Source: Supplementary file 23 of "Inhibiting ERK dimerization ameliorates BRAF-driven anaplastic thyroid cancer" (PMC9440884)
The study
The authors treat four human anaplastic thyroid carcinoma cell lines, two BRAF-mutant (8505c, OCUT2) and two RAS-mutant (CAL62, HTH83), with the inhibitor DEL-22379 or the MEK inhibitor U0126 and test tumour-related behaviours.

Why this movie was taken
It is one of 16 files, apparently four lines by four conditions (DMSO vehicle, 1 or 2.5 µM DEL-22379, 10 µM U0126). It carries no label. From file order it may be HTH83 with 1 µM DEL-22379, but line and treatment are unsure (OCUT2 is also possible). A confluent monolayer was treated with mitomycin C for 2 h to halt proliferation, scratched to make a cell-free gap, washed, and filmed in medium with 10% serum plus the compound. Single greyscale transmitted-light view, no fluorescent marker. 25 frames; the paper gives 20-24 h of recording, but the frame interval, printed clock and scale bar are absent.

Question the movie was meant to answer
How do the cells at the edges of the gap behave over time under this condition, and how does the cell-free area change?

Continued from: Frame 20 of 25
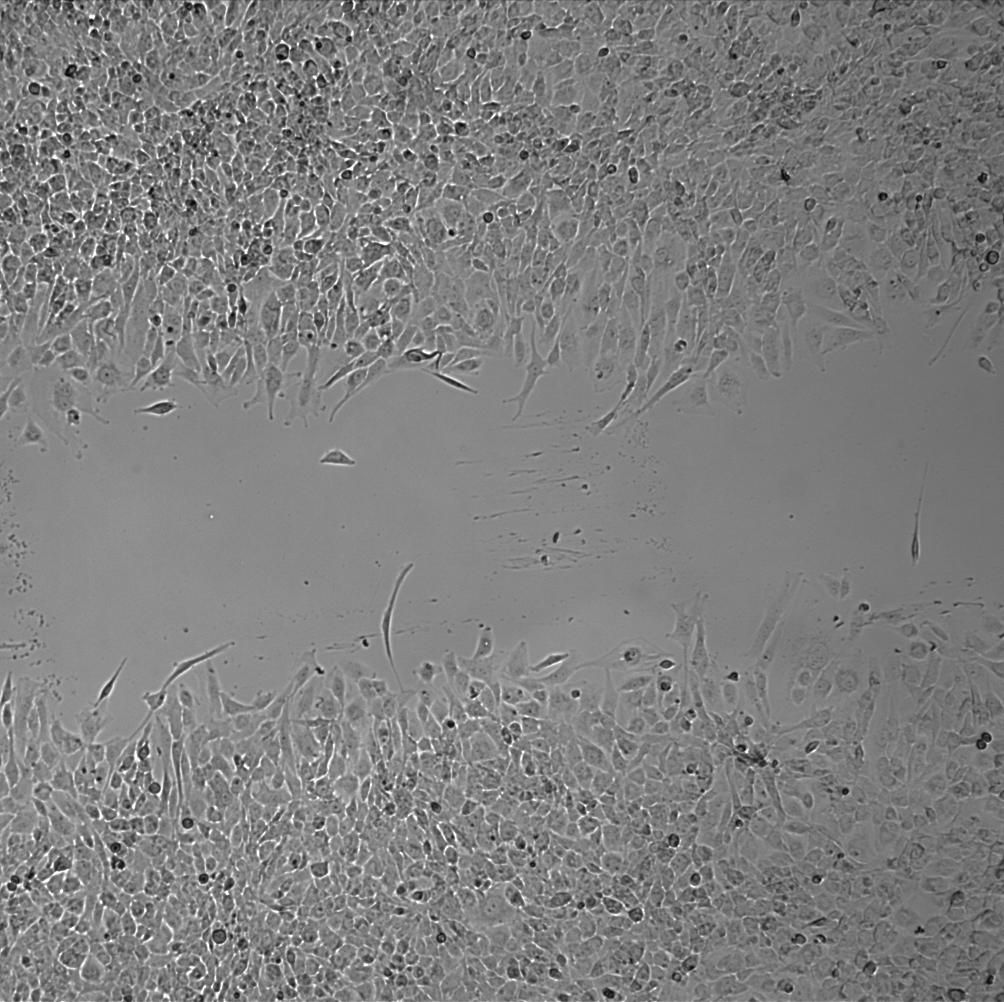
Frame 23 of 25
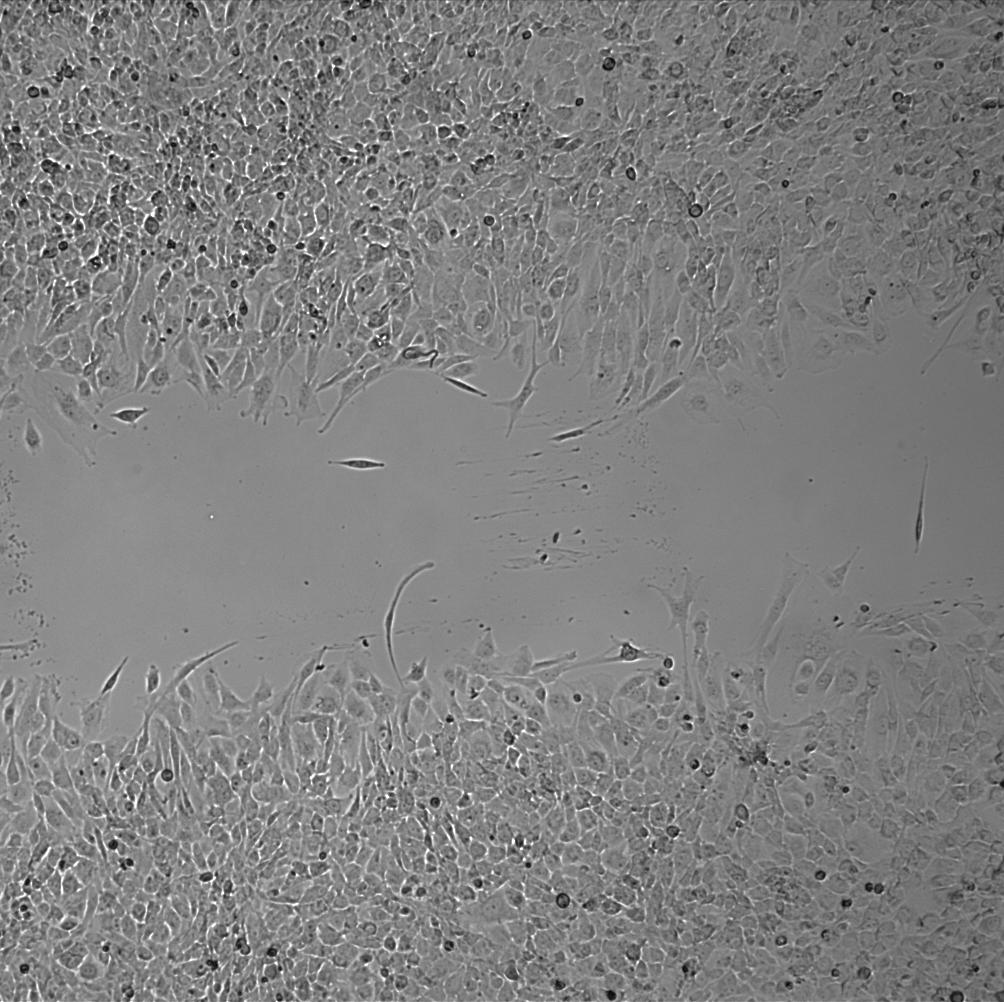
The cells still polarise and crawl, but they barely close the gap because few hold a direction across it. The escaped cell shows this well: it loses its broad front and stretches into a spindle lying parallel to the margins, so the wide actin-rich front I inferred last time did not last. Another loose cell lengthens, slides along the upper margin and shortens again.

Some leaders do gain ground. From the upper margin, a cell draws its body out as a compact spindle, trailing a thin link to its neighbours, while another shifts forward on a forked front. In the lower sheet, one leader widens its branched front and moves up over a long tail, and a rounded cell re-spreads into an angular body with a long process, so its rounding was reversible. The longest leader mostly bends sideways, as if its tip is gripping off-axis.

The stranded cell's body turns back toward the upper sheet, its second reversal. It draws steadily toward the long process it had kept extended that way, so it looks like a bipolar cell that switches ends after hours of steady movement, not one unable to hold a front.

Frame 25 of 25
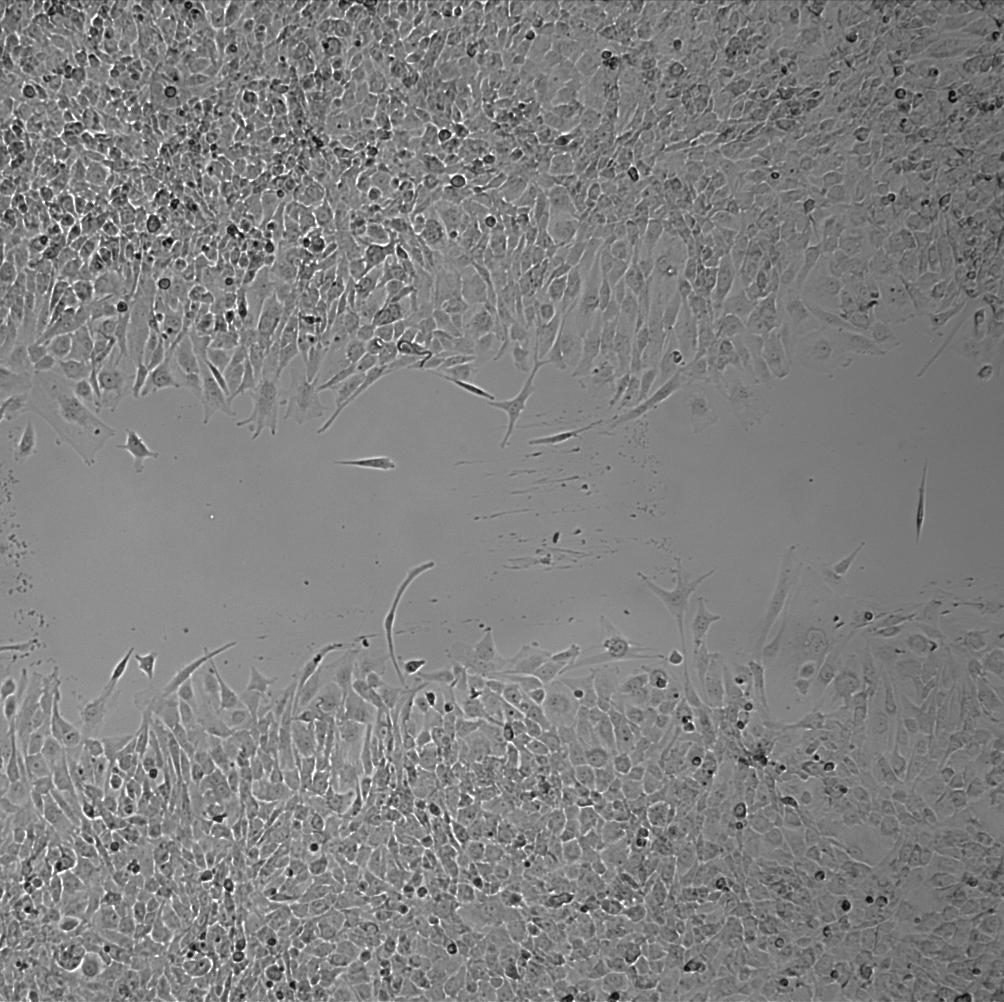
The cells end the recording motile but poorly coordinated: they keep rebuilding fronts, yet the gap barely narrows. The escaped cell shows why. It swaps its symmetrical spindle for a blunt front and thin tail, probably by concentrating actin assembly at one end, but that front points along the gap. The tethered leader nearby also slides mainly sideways while its trailing link stays attached.

Other cells do gain ground. A loose spindle beside the upper margin becomes a wedge, then a multipolar star slightly farther into the gap, as if several protrusions were competing. A neighbouring margin cell shoots out two slender processes, then shortens and broadens them. In the lower sheet, the forked leader widens its front and an adjacent cell spreads forward, but the longest leader stalls.

Overall, early spreading and crawling gave way to unstable, individual steering, leaving a wide gap. Without the matched vehicle movie, this cannot be assigned to ERK inhibition.

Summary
Wounding removed neighbours from one side of each carcinoma sheet, and margin cells responded by spreading and then crawling. With proliferation blocked by mitomycin C, actin-driven protrusion, adhesion turnover and myosin contraction probably did most of the closing. If 25 frames span 20–24 h, each interval is about 50–60 min.

At frame 1 the margins were rounded and torn. By frame 2 (about 1 h) they had lamellae and the gap was about a tenth narrower. By frame 5 (about 3.3–4 h) tapered spindles led both fronts and roughly 30% of the gap was gone. By frame 14 (about 11–13 h) a little over two-fifths was closed. Cells then increasingly stretched, turned, rounded, re-spread or broke free, while the sheets gained about another tenth of the original width by frame 25. Closure thus fell from about 8% of the original width per interval to about 1%: slow, but cumulative. Cells remained motile throughout, so loss of direction and tethering probably limited closure.

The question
Edge cells spread, polarise and crawl inward from both sides, and the two sheets advance by nearly equal distances. Fronts are jagged, with leaders tethered to followers and a few free cells. The cell-free area shrinks fastest between frames 1 and 5, more slowly to frame 14, and slowest to frame 25, when slightly under half remains (about 43–48%, depending on how leaders and debris are counted). The sheets never meet.

The movie answers the descriptive question clearly; absolute rates are missing because interval and scale are. Three other files of the series show similar-looking cells with gaps of similar starting width (one about an eighth narrower). All begin with the same lamellae and lose about a tenth to a fifth by frame 2. Afterwards they diverge: by frame 14 one is almost closed and the others have lost about three-quarters or more by the same measure, with many more cells entering one gap; by frame 25 one is covered and two keep only small, partly bridged spaces. This movie therefore shows the weakest closure of the four, and what it lacks is sustained crawling, not initial spreading. None is labelled, so which is vehicle and whether a drug causes the difference remain unknown. In breast cancer cells, DEL-22379 lowered phosphorylation of myosin light chain and paxillin and removed actin protrusions (PMC11792999); here lamellae and spindles still form.

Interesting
First, the stranded cell moves in long legs rather than wavering. Its body advances toward the upper sheet from frames 2 to 16, runs back until frame 20, then turns again, ending about a tenth of the original gap width nearer the upper sheet. It can sustain a direction for hours, then switches ends. The two reversals are clear, but their cause is a guess from one cell. Tracking many isolated cells with Rac and ERK biosensors, with and without inhibitor, would test it.

Second, several leaders bend or turn along the gap (frames 14–25), so motility and closure come apart. Unstable polarity, tether tension or guidance by the scratch could cause this. One tethered leader turns parallel to residue streaks, and in a similar-looking sibling movie with more streaks, cells line up along them, which favours guidance in places. Laser-cutting tethers, or using barrier-made gaps on unscarred substrate, would separate these causes.

Third, cells deep in the sheets change from mixed spindles to compact polygons already by frame 2 and largely stay so, while margin cells elongate. The similar-looking sibling movies start with the same change, so recovery from scratching and washing is likelier than an effect of this condition; stronger cell–cell contact could be how it happens. Cadherin and actin imaging in scratched and unscratched cultures would help.

